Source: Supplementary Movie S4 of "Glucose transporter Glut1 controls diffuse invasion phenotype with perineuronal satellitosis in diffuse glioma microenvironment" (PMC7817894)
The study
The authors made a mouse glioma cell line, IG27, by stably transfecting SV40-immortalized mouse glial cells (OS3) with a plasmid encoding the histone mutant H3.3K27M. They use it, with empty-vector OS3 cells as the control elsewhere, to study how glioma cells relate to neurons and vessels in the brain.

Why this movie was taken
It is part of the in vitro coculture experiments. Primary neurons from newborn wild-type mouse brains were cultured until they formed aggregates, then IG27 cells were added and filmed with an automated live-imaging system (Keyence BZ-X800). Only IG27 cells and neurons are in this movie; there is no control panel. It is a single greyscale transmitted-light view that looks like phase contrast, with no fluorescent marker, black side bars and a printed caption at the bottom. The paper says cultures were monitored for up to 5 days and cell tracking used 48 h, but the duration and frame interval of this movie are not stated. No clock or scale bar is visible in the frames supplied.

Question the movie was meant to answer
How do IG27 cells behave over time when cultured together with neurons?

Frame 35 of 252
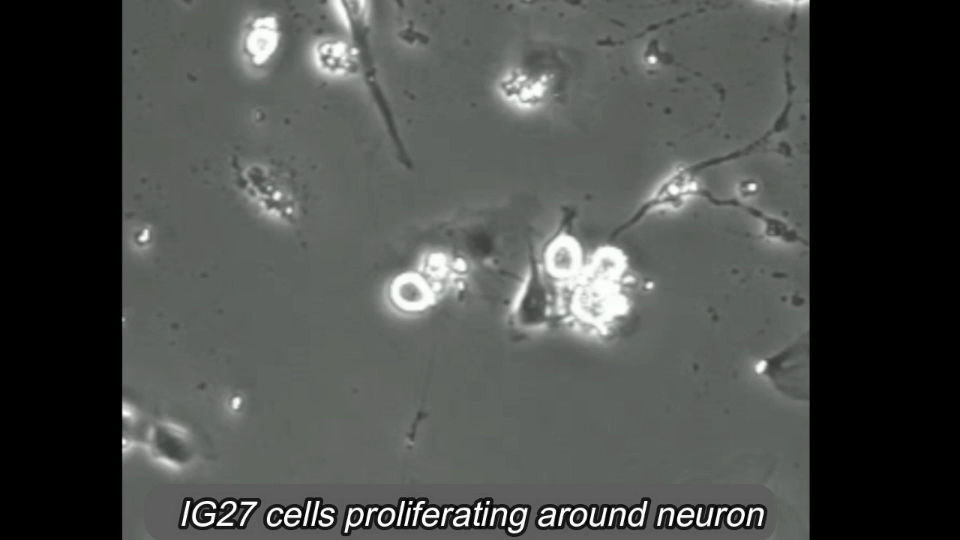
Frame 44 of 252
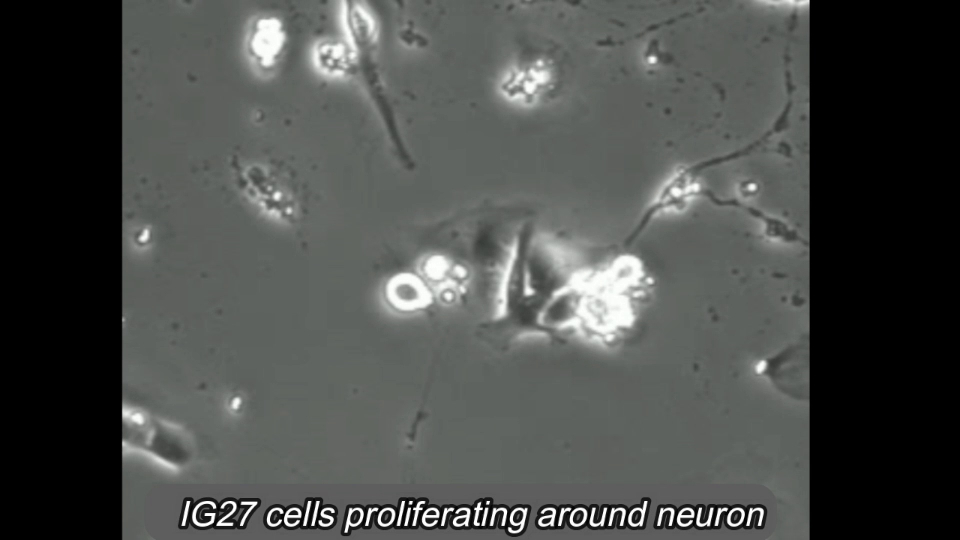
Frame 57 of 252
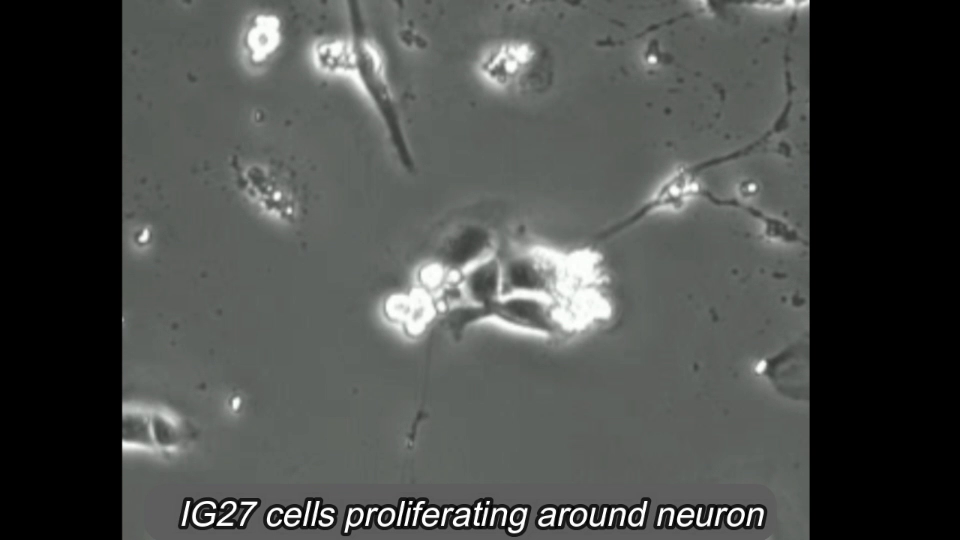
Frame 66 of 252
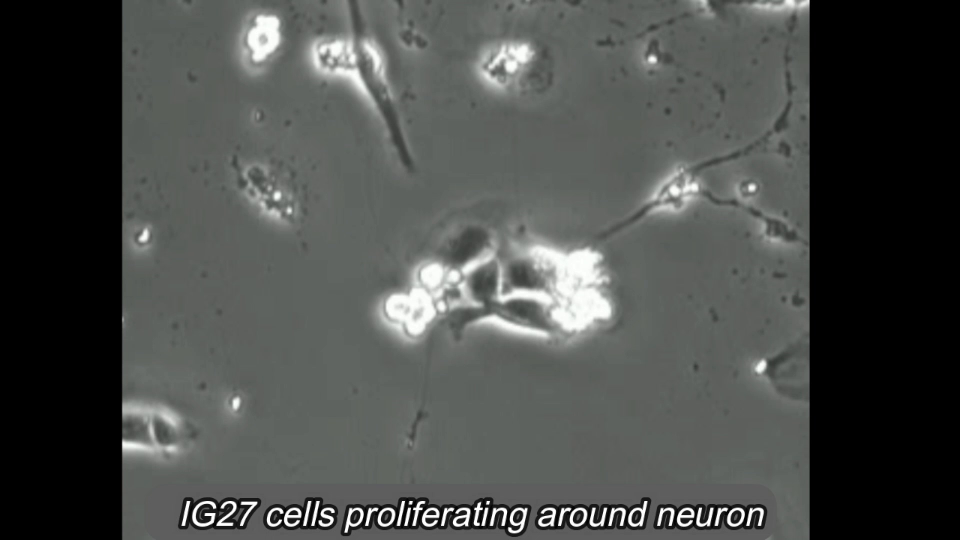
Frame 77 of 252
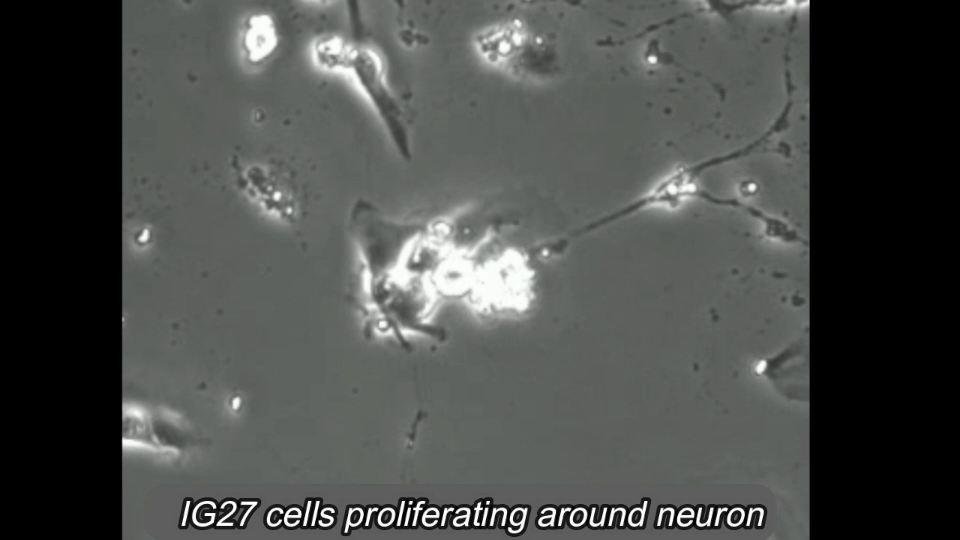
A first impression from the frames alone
A neurite bends under compression, then nearly doubles in length as IG27-like cells draw the aggregate away, and never shortens back. Seen: at 47-53 the aggregate moves toward the soma and the neurite bends sharply onto its edge. At 57 it straightens, and by 72-78 it reaches roughly twice its frame-47 length (eye estimate), ending in a swollen tip with a bead just short of the displaced aggregate. The soma and fixed specks on the substrate stay put, so this is not stage drift. The neurite keeps about this length to frame 251, although the aggregate rocks back and forth. Established: axons pulled by a moving attachment can lengthen by towed growth, adding material rather than only stretching elastically. Inference: traction from glioma cells on a neuronal cluster may set neurite length, a mechanical effect separate from secreted factors or synapses. The swollen tip could instead be a growth cone advancing by itself, or the stump of an overstretched neurite.

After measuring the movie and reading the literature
A nerve process perhaps uncovered, not lengthened
In one nerve cell, a process that seems to double in length as a clump of cells moves away may simply have been uncovered, because the clump's glare hides its end beforehand; the bend is real, but new growth and pulling by glioma cells are not shown.

This is one neurite in one movie. The first reader saw it bend under a moving cluster, then nearly double in length as the cluster withdrew. The bend is real. The doubling holds only for the part that can be seen.

The deciding test cannot be run: in all four exposures before frame 67 the neurite's end is buried in near-saturated cells, with no neuronal label. So neither new length nor its absence is proved. No blocker, cut or IG27-free version of this field exists either, so the cause is untested.

The movie is also coarser than it looks: the whole episode is six exposures at an unknown interval. The substrate is steady to 0.2 px. Visible length is 90, 83 and 82 px as the aggregate advances and the shaft bends, 102 px as it straightens, and 140 px once the aggregate has gone. A swollen end and a bead then lie in the open, 153 px from the soma.

Could that length have been there already? In three of four earlier exposures the missing part fits straight inside the bright mass; in the fourth it is about 7 px too long and must curve. At frame 64 the hidden tip would lie about 10 px from where the bead next appears, or 6-20 px with realistic error. The shaft does not thin, and the aggregate moves about 80 px and draws clear of the tip. Against this, many directions into the mass fit equally well, and the bend shows that the neurite was held at the aggregate's edge. Unmasking remains the simplest account, at about 60%; towed growth keeps about 20%.

The claim that the neurite never shortens is wrong by about 10%.

Afterwards the tip moves the same way as the aggregate in 15 of 18 steps vertically, more weakly horizontally. One of four control regions also correlates with the tip, and the link to the soma rests largely on the last two exposures. A mechanical connection is likely but not secure. Spread cells bridging two clusters that merge suggest contraction, but they are unlabelled.

Of two independent fields in the other movies, S2 has one cable that lengthens and later shortens, with a cluster travelling along its other neurites, so IG27 may not be needed. The WT field shows an aggregate that also moves and a bulb-ended neurite that retracts.

The paper's text, Figure 2 and supplement text do not discuss neurites or force; the Figure S5 image could not be opened. Towed axons and clusters coupled by taut neurites are known. A neuronal membrane label and dense time points would settle it.

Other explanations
TOWED GROWTH (about 20%). For: a real moving attachment, edge grip, tip partly following the aggregate, normal calibre as reported for towed axons. Against: needs about 51 px of new neurite in one exposure gap, then no net growth in 18 further steps; the aggregate edge ends 26 px beyond the bead at 74. Tip moves of up to 28.5 px per step do occur later, so a large displacement in one step is not impossible. Unknown interval prevents a rate test.
STRETCH, elastic or viscous (about 8%). For: straight shaft, soma shifts about 1 px towards the aggregate at 74, later 10% shortening. Against: no thinning (phase contrast is not linear in thickness).
GROWTH CONE ADVANCING BY ITSELF (about 6%). For: swollen tip; control regions make coupling less specific. Against: no net advance after 84.
TORN STUMP (about 6%). For: bulb and bead; 1 bulb-ended neurite in WT S1 retracts fully. Against: this one loses only about 10% and moves with the aggregate in 15 of 18 y steps.
DRIFT or SPLICING: excluded for the bend and the exposure of the tip.

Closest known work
NEAREST OPENED: PMC4532915, perspective on tension-driven axon assembly: axons towed by a migrating target cell lengthen, final diameter reported normal. Same: axon pulled by a moving attachment. Differs: elongation is established there, not here. 
PMC3222678 (passages): neuronal clusters coupled by taut neurites that drag them together. Same: cluster movement with neurite load, closest to S2. Differs: neurons only; no glioma.
PMC5561127 (passages): outside forces extend axons retrogradely in zebrafish. Differs: the soma moves, in vivo.
PMC7763100 (passages): satellitosis review; no traction on neurites in the passages found.
PMC7780124, PMC4547500: abstracts only, applied stretch growth.
LEFT AS NEW: at most a glioma-associated aggregate displacing one neighbouring neurite; no direct match among hits of four limited title/abstract searches, which cannot prove absence.

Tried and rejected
Stage drift: excluded. File frames as time points: rejected. Thinning as sign of stretch: none found. Direct view of the hidden tip: impossible. 'Path on bright cells' as evidence: rejected as non-discriminating by an angle null. Continuous soma tugging: not kept, depends largely on the last two exposures. Specific tip-aggregate coupling: weakened, 1 of 4 control regions also correlates; a first control gave no value. Lower-left debris as drift check: unusable. S2 cable as proof of elongation: fibre ends hidden in clusters, mover unclear.

